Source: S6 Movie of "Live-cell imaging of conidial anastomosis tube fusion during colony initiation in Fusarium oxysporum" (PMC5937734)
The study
The authors incubate microconidia (small asexual spores) of this plant-pathogenic fungus in liquid media in glass-bottomed slide chambers. They vary medium, temperature, spore density and pH, and use light and confocal microscopy to examine how the spores germinate and how young germlings grow and behave towards one another.

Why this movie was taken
It is part of the basic description of germling behaviour under the standard culture conditions. Spores and germlings, presumably the wild-type strain 4287, are in 1% potato dextrose broth with 25 mM NaNO3 at room temperature. It is a single greyscale transmitted-light panel (brightfield or DIC; which one is not stated for this movie), with no fluorescent marker. Germ tubes are the outgrowths from the oval spores; refractile bodies are visible inside the cells. One image was taken every 30 s over 112 min; the printed clock counts from the start of filming, and the spores' age at 0 min is not stated. Scale bar 10 µm.

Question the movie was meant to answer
How do the shape, growth and contents of neighbouring germlings change over about two hours, and how, if at all, do they affect one another?

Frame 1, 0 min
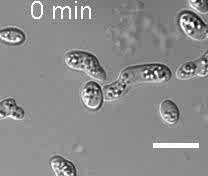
These are *Fusarium oxysporum* microconidia, small walled spores that carry enough reserves to restart growth once they have water and nutrients. Typically a spore first swells, then sets up a polarity site where actin and secretory vesicles deliver membrane and wall-building enzymes, while turgor helps push out a germ tube. In this and other filamentous fungi, neighbouring germlings can also sense each other, home by redirecting tip growth, adhere and fuse through short conidial anastomosis tubes. The movie asks whether these neighbours simply elongate or also influence one another.

The population is already out of step: some cells are still smooth ovals about 6 µm long, while others have broken symmetry. The longest central germling spans about 15 µm, with a narrow bend probably marking where the tube left its spore. Its near end abuts an ungerminated-looking oval spore, and the tapered end of a curved germling lies close to both. Walls still outline each cell, so I see contact or near-contact but no evidence of cytoplasmic continuity; chance settling could explain it as well as attraction. The refractile bodies packing most cells are probably lipid droplets and small vacuoles, the stores and compartments that growth would draw on or remodel. Nuclei cannot be identified without a label.

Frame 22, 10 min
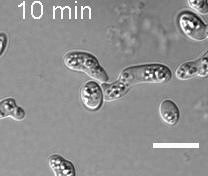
The curved germling is adding wall at its tapered tip, which has advanced roughly 0.5 µm toward the base of the central germling. There, facing it in the gap beside the oval spore, a rounded corner has sharpened into a small point. The long germling's far tip has barely moved. This favours local polarised growth over chance settling alone, and probably means that secretory vesicles are being delivered to the two facing sites. Mutual attraction, as between fusion tubes in other filamentous fungi, would explain this, but so would growth into the only free space. The walls still separate the two cells, so contact is not fusion.

Refractile bodies rearrange inside the cells, consistent with active cytoplasm, but nothing is seen passing between them. A smooth spore at the field's edge drifts and turns in and out of view. Microconidia have no flagella, so fluid probably carries it, whereas the clustered cells hold their places and are probably stuck down.

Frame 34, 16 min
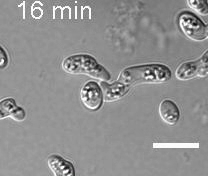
The two facing germlings are now probably pushing on each other as they grow. The curved germling swings steadily as one body: its rounded rear end moves a little over 1 µm, down toward the oval spore's side, while its tip rises slightly and slides along the base of the central germling. It lengthens by only about 0.5 µm, so most of the movement is pivoting. Meanwhile the point on the central germling extends a little farther, between the oval spore and the underside of the curved cell's tapered end. Turgor-driven wall extension there would lever the curved cell round; its own tip pressing on a fixed wall could do the same, and drag from fluid is possible.

This corrects my earlier view that all the clustered cells are stuck down: this one can turn. Its rear had not moved during the first ten minutes, so its earlier tip advance was still real growth, and the turning begins only now. The growing point strengthens the case for local polarised growth, but both walls remain visible and fusion is not shown.

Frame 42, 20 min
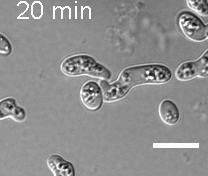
The central germling's small point is turning into a short, blunt peg that presses up beneath the curved cell's tip, as expected if new wall is still being added at a focused site. The peg gains only a few tenths of a micrometre and the curved cell's tip is lifted by about the same amount, while the germling's far tip has not measurably advanced, so growth remains biased toward the contact. The curved cell's rear shifts back and toward the oval spore by 0.3 to 0.5 µm, more slowly than before. The peg could be pushing it, or the cell could be lengthening against a fixed contact. A visible boundary still separates them.

In the germling with a young bulge near the field's edge, dark bodies lie inside the lobe again after it looked clearer for several minutes. The lobe also held such bodies in the first minutes of the movie, so they come and go through its base. This shows mobile contents shared between spore and lobe rather than a first filling of a new outgrowth. The loose spore swings in and out of view in both directions, which fits Brownian motion or a weak tether better than steady flow.

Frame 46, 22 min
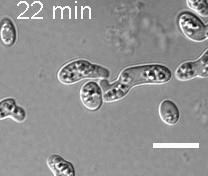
The curved germling has probably slipped free of a weak hold on the glass, turning around its contact with the central germling. Its rounded rear end creeps about 0.5 µm over the first minute and a half, then swings over 1 µm toward the oval spore's side within 30 s, while its tip stays near the peg and its length barely changes. Growth alone rarely moves a cell that fast, so my picture of steady pushing needs revising: slow wall extension may have built up strain that was then released. A fluid nudge, like those that keep turning the loose spore, could also have done it.

The peg still presses beneath the tip, slightly longer and blunter, and is free of large bodies. The curved cell's tip has also become clearer, perhaps because vesicle-rich cytoplasm excludes larger organelles there, or because the cell rolled as it swung. The boundary between them persists, and the oval spore still shows no outgrowth.

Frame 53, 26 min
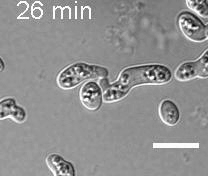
The curved germling stops turning, probably because its concave underside has come to rest against the oval spore. Its rear end moves about 1 µm toward that spore, nearly all of it in the first minute and a half, then holds still for the remaining two minutes while the oval spore stays put. A decelerating swing into an obstacle fits a relaxing or passively pivoting cell better than steady pushing by growth, and supports last note's revision.

The central germling's peg, meanwhile, probably continues to lengthen slowly, now standing a few tenths of a micrometre taller under the curved cell's tip, which is displaced slightly up and back. Some of that could reflect the pivot, but the central germling's far tip still has not advanced, so its growth remains concentrated at the contact. The boundary between peg and tip persists, with no visible transfer of contents. Refractile bodies keep rearranging within each cell, showing that the cytoplasm is mobile but not that it is shared.

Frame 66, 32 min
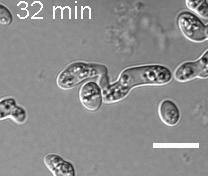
The curved germling and the central germling's peg are probably joining into a continuous bridge, which also lengthens. At 26 min a notch and a boundary still separated the curved cell's tip from the peg. By 28 to 30 min the notch is only a shallow kink, and by 32 min one nearly unbroken outline runs from the tip's corner down into the central germling, with no clear wall across it. Over the same minutes the corner is lifted by about 0.6 µm, so wall is probably still being added in the bridge. That would fit local wall digestion and remodelling, followed by membrane merger, as in anastomosis tubes elsewhere. Tight adhesion, or a slight roll that hides the cross-wall, could look the same. A dark body enters the foot of the peg at 28 to 29 min, so organelles already reach its base, but none is seen crossing and shared cytoplasm remains unproven.

The curved cell's rear now nearly stays put, as expected if the contact and the oval spore hold it. The central germling's far tip also remains stationary. By contrast, the germling at the lower edge extends its visible end by about 0.5 µm, probably by polarised growth, so arrest is not general.

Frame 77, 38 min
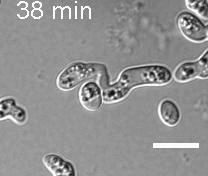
The bridge keeps lengthening slowly, its corner rising about 0.3 µm, and organelles repeatedly enter it, so the lumen is open at least on the central germling's side. A dark body, probably a small vacuole or lipid body, sits near the bridge's base at 36 min. A similar one lies over 1 µm up inside the bridge at 37 min, one is at the base again 30 s later, and the lumen is clear by 38 min. If it is one body, it went up and slipped back; none is seen arriving among the curved cell's granules, so exchange of contents is still unproven. The persistently smooth outline makes a momentary roll a weaker explanation for the missing wall, though a thin septum could go unseen.

The oval spore, still without an outgrowth, gathers its granules to one side of an increasingly sharp oblique line, leaving the other side clear. This could be a new septum or the edge of a large vacuole. The central germling's far tip remains stationary, but the germling facing it has closed the gap by about 0.4 µm since 26 min, and the lower-edge germling advances perhaps 0.2 µm.

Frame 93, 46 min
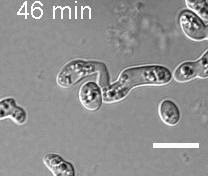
The bridge between the two germlings persists and lengthens, and its lower part still admits organelles from the central germling. Dark bodies lie about 1 µm up the bridge at 41 min and again at 44 min, each time with one at the base shortly before or after, and by 46 min granules only cluster at its mouth. This fits repeated short excursions with return, driven by diffusion or cytoskeletal transport, better than steady flow. No body is seen reaching the curved cell, whose own granules pack the neck but stop short of the clear bridge, so continuity remains probable rather than shown.

The elbow rises by about 0.4 µm and the curved cell's body by about 0.5 µm, opening a gap above the oval spore while the bridge's base stays put. The bridge wall is therefore probably still extending, with some pivoting as the inner angle sharpens. The central germling's far tip remains stationary.

In the oval spore, the sharp oblique line softens and granules spread into part of the clear zone. This argues against the new septum I offered earlier and favours a shifting vacuole edge.

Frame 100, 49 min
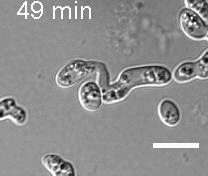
The bridge's lumen now appears open along most of its length, which strengthens the case that the two germlings have fused. A dark body, probably a small vacuole or lipid body, sits midway up the bridge shortly after 46 min and one is near the base by 47 min. By 48 min one lies about 3 µm higher, close to the elbow where the bridge meets the curved cell's neck, and 30 s later it is gone. If this is a single body, it moves back and then forward, as expected from diffusion or two-way cytoskeletal transport rather than steady flow. The boundary visible at 26 min lay roughly midway up this span, below what was then the curved cell's tip, so the body has probably passed the old contact unless growth has carried that site upward. Any remaining septum would probably have to lie at or beyond the elbow. Still, no arrival among the neck granules can be followed, so delivery into the curved cell remains unproven.

Granules spread further into the oval spore's formerly clear side, again favouring a remodelling vacuole over a septum. The lower-edge germling gains at most 0.2 µm, while the central germling's far tip stays still.

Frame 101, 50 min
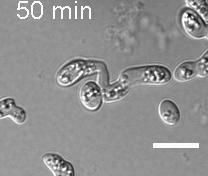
The fused-looking pair holds its shape over this short interval, and no growth or transfer of contents can be separated from a small focus shift that changes the contrast in every cell. The new brightness of many granules therefore isn't evidence that lipid bodies or vacuoles have changed.

The bridge keeps its smooth outline, and its lumen is clear of large bodies. One small dark body stays at its base, in the central germling, while the curved cell's granules still crowd the neck and stop abruptly just before the elbow. That steady limit lies where I placed any remaining septum. A thin cross-wall could hold the granules back, but so could a large vacuole or organelle-excluding cytoplasm filling the bridge, and no distinct wall is resolved there. Fusion remains probable, with mixing unproven.

The oval spore still has no outgrowth and keeps one pole mostly clear, probably a vacuole. The central germling's far tip has not advanced.

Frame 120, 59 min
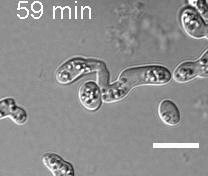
The joined pair keeps its bridge and the central germling's far tip stays put, while organelles again move through most of the bridge. A faint dark body lies at the elbow at about 51 min, one is in the upper bridge 30 s later, one in the lower bridge at 53 min and one at the mouth by 54 min. A faint patch recurs at the elbow at 53 min, so these need not be a single body travelling down toward the central germling, and none is followed out of or into the neck. The curved cell's granules withdraw about 1 µm from the elbow, leaving clear lumen in the nearest neck, so the steady granule limit I noted before need not mark a septum; an expanding vacuole or organelle-poor cytoplasm could exclude them. The cell's rear lifts about 0.5 µm and the elbow perhaps 0.2 µm, by pivoting and a slowing bridge extension.

The oval spore's granules spread through its clear pole between about 53 and 58 min, consistent with vacuole remodelling, yet no outgrowth follows. Granules likewise enter the clear end of the germling facing the central germling's far tip. The two ends stay separated, with no new protrusion to suggest homing. The lower-edge germling's extension has stalled or slowed below detection.

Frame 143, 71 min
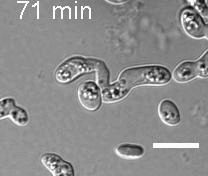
The joined pair still admits organelles into its bridge, with no sign of net flow into the curved cell. After the bridge looks clear for more than ten minutes, a dark body, probably a small vacuole or lipid body, lies high in it at 67 min and about 1 µm lower at 68 min. It then leaves the middle, perhaps reaching the elbow's outer wall, and by 69 min one is high again before bodies appear near the base from 69 to 71 min. If it is one body, it moves back and forth within about 2 µm, as diffusion or two-way transport would. Its entry is not seen, so its origin in either partner stays open and mixing unproven.

In the oval spore, granules gather again at one pole and leave the other clear, so this compartment is reversible, as a remodelling vacuole would be. Still no germ tube forms. The lower-edge germling gains perhaps 0.2 µm and the young bulge at the opposite edge up to 0.4 µm, near the measurement limit, while the central germling's far tip stays put.

A smooth, ungerminated spore drifts in, turning sideways within two minutes. It is unattached, so its approach is not evidence of attraction.

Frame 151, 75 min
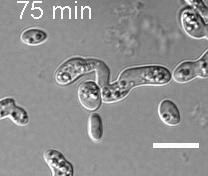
The attached germlings show little new growth, and the two loose spores show what movement without growth or adhesion looks like. The smooth one tumbles through nearly every orientation, almost touches the oval spore at 73 min, swings away by 74 min and returns by 75 min without sticking. Rotation this quick fits Brownian motion in a cell this small. A second, with two dark bodies inside, drifts in from the upper edge. Both end up displaced the same way, so weak flow probably adds to the diffusion.

The dark body in the bridge is gone within 30 s of 71 min, and the lumen stays clear afterwards. Round bodies, probably vacuoles, become more distinct at the central germling's base, but whether one is that body can't be told, and mixing remains unproven.

The lower-edge germling shifts abruptly after 73 min, its end and flank moving together by up to 1 µm. Some advance I credited to tip growth may therefore have been sliding or pivoting.

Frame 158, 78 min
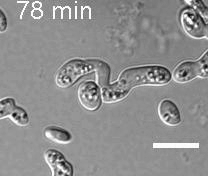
The joined pair has begun to grow at a new place: the elbow's outer corner bulges into free medium by about 0.3 µm in three minutes, filling out its previously bevelled profile. The inner angle stays fixed, so this is probably local wall addition rather than flexing. This corner was the curved cell's tip before the joining, so resumed polarised growth there is a reasonable guess. At the same time the curved germling's rear sinks about 0.7 µm toward the oval spore, undoing much of its earlier lift; the new expansion may be levering it round, or it may be settling passively.

The bridge lumen stays clear of large bodies, even as dark bodies at the central germling's base repeatedly regroup and a few granules lie along its previously clearer tube. That fits cytoplasmic mobility within that cell, not demonstrated exchange. The oval spore's granules again spread partway into its clear pole, without an outgrowth.

The smooth loose spore leaves the oval spore, tips partly on end at 77 min, and finishes beside the lower-edge germling, about 8 µm away. Weak flow plus Brownian tumbling explains this better than attraction, and near-contact alone clearly has not produced adhesion.

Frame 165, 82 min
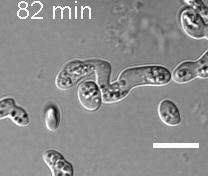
The elbow of the joined pair keeps expanding, its outer corner advancing another 0.3 µm or so while the inner angle and the bridge's base hold still. That pattern is expected from continued wall addition at this corner, not from bending alone. The curved germling's rounded body meanwhile sinks by about 0.6 µm toward the oval spore, and a shallow dent sharpens on the outer side where it meets the clear neck. The dent is probably a flexing hinge between the old spore body and the still-growing neck.

Organelles enter only the near end of the bridge: a dark body lies in the lower bridge at 79 min, is gone 30 s later, and one sits at the mouth from about 81 min. The few granules in the central germling's clearer tube disappear, and the oval spore's regroup, without outgrowth.

The smooth loose spore flips on edge, then travels several micrometres back from the lower-edge germling within 30 s, again matching passive tumbling.

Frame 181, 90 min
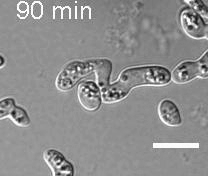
The elbow of the joined pair grows on, its outer corner advancing about 0.5 µm, while organelles move at both ends of the bridge. The curved germling's granules now spread about 1 µm farther along its neck toward the elbow, becoming clear by 88 to 90 min and passing the dent, so the neck remains continuous with the curved cell. From the other side, a dark body sits in the lower bridge with another at its mouth. The middle stays clear and nothing is seen crossing, so fusion is probable but mixing unproven. The curved cell's sinking slows to about 0.2 µm.

In the central germling, a round body, probably a vacuole, moves about 1 µm from the spore end into the tube, mostly between 86 and 88 min, yet the far tip does not advance.

The young bulge gains perhaps 0.3 µm, tapering as its tip clears of dark bodies, possibly as vesicle-rich cytoplasm gathers there. The isolated oval spore's end draws out by about 0.2 µm into a distinct corner, perhaps an early polarity site or a small roll. The smooth loose spore passes beside the lower-edge germling and leaves without sticking.

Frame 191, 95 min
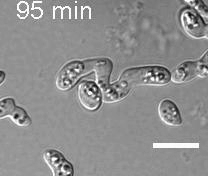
The curved germling's contents now reach the elbow, so its cytoplasm occupies that corner. At 91 min its granules stretch along the neck. Within a minute a round body, probably a vacuole, sits at the elbow while the remaining granules draw back toward the spore body, leaving the neck clear. The elbow body elongates from 93 min without entering the descending bridge. With dark bodies still in the lower bridge, organelles have approached from both ends. This strengthens the case for fusion, but no body is followed across, so mixing remains unproven.

In the central germling, the round vacuole-like body returns about 1 µm from the tube toward the spore end, mostly between 92 and 93 min, again showing two-way movement without far-tip growth. The germling facing that still tip now abuts it, having closed a gap of about 1 µm since the start. Its own neck has barely shifted, so growth explains this better than sliding, though homing is not shown.

The young bulge gains perhaps 0.25 µm, and the isolated spore's corner sharpens slightly, favouring an early polarity site over a small roll. A loose spore nearly touches the bulging germling at 93 min, then leaves without adhering.

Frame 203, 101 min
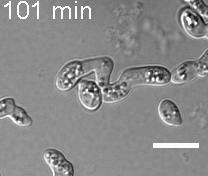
Organelles still linger at both ends of the bridge without being seen to cross, so the joined pair gives no new evidence of mixing. The vacuole-like body at the elbow changes from elongated to compact by 96 to 97 min, then fades but stays there, as a deformable compartment rolling or shifting in depth would. Dark bodies also remain in the lower bridge. If the lumen is continuous, these organelles are not being swept by bulk flow; tethering, crowding or an unresolved septum could hold them. The elbow's outer corner advances another 0.25 µm.

In the central germling, the round vacuole-like body edges about 0.5 µm toward the tube, then returns from 98 min. Its switch from bright to dark is probably a change in depth, not content. The far tip remains still.

The oval spore, long smooth, now has a clear shoulder on the pole facing the curved cell's underside, while its opposite pole has not moved. A slow local outgrowth is likelier than squeezing, which would flatten it. Its granules spread into the clear pole and partly regather. The young bulge gains perhaps 0.25 µm and stays tapered, consistent with slow tip growth, whereas the isolated spore's corner barely changes.

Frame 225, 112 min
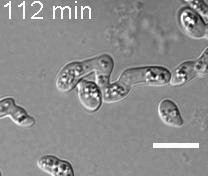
The joined pair remains a stable partnership, while slow polarised growth shows in it and in several neighbours. The isolated spore's corner advances gradually by about 0.3 µm into a blunt nub, making an emerging germ tube more likely than a roll. The young bulge gains about 0.5 µm behind a clear, rounded cap, as expected if vesicles keep supplying its tip.

In the pair, the elbow rises slowly by about 0.5 µm while its inner angle and the curved cell's rear stay nearly put, so this corner is probably still adding wall. Dark bodies in the lower bridge climb roughly 0.5 µm and granules re-enter the neck, but the vacuole-like elbow body stays and nothing is seen crossing. Fusion is probable; mixing was never demonstrated.

The oval spore's shoulder reaches the curved cell's underside from about 103 min. This could be the start of a second contact, but walls remain visible and no joining is seen. The central germling's far tip ends as it began, while the germling abutting it extends a small corner beneath that tip. The lower-edge germling swings over 1 µm within the last 30 s, too fast for growth and clearly pivoting.

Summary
Germlings of *F. oxysporum* grow where polarity machinery, probably actin-guided vesicles working with turgor, adds wall. At 0 min the curved germling's tip already lay near the central germling's base. By 10 min a point had formed on that base, and it became a peg by 20 min. The curved cell pivoted around this contact, fastest at about 22 min, and settled against the oval spore by 26 min. Between 26 and 32 min the boundary between peg and tip disappeared, leaving a smooth bridge that lengthened until about 60 min and lasted to 112 min. Organelles entered its base from 28 min and reached the elbow by 48 min; others came to the elbow from the curved cell's side at 92 min, but none was followed across. From about 74 min the elbow's outer corner grew outward by about 2 µm. The central germling's far tip never advanced. The touching oval spore reshuffled its granules and, late on, grew a shoulder that met the curved cell from about 103 min. Elsewhere, the young bulge lengthened by about 2 µm, a little over half of it after 78 min, and the isolated spore formed a nub by 112 min. Loose spores tumbled past without sticking.

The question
The movie answers this partly. Growth is slow, local and unsynchronised, and contents rearrange constantly: compare 0, 78 and 112 min for the bulge and the isolated spore. Neighbours do affect one another mechanically, through the pivoting at 10 to 26 min, and one pair very probably fuses: 26 min shows peg and tip separated, while 32, 50 and 112 min show one continuous outline, and at 48 min a body lies above where the boundary had been. Attraction is suggested by facing growth at 10 to 20 min, but the cells began almost touching, so growth into free space also fits. A thin septum could be missed, so cytoplasmic mixing remains unproven. The behaviour of one pair cannot show how common this is.

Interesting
1. The central germling extends its peg while its older far tip stays still. Contact may redirect secretion, or that tip may already have stopped. The pattern is clear, its cause is not. Labelled polarity or vesicle markers, filmed from before contact in paired and solitary germlings, would test this.

2. Two more contacts form late. The germling facing the still tip closes a gap of about 1 µm, mostly at 24 to 38 min, abuts it by about 95 min and then extends a corner beneath it; the oval spore's shoulder meets the curved cell. Both look like local growth rather than sliding. They could be further attraction or growth that happens to meet a neighbour; I have low confidence in homing. Longer filming, with mutants unable to home, would help.

3. The junction keeps changing after it forms. Its elbow, once the curved cell's tip, holds nearly still from 60 to 72 min, then expands while the inner angle stays fixed, as the curved cell's body swings back toward the oval spore. I am fairly confident this is new growth, perhaps a restarted tip. Wall staining would locate new wall, and differently labelled partners or photobleaching would test continuity.

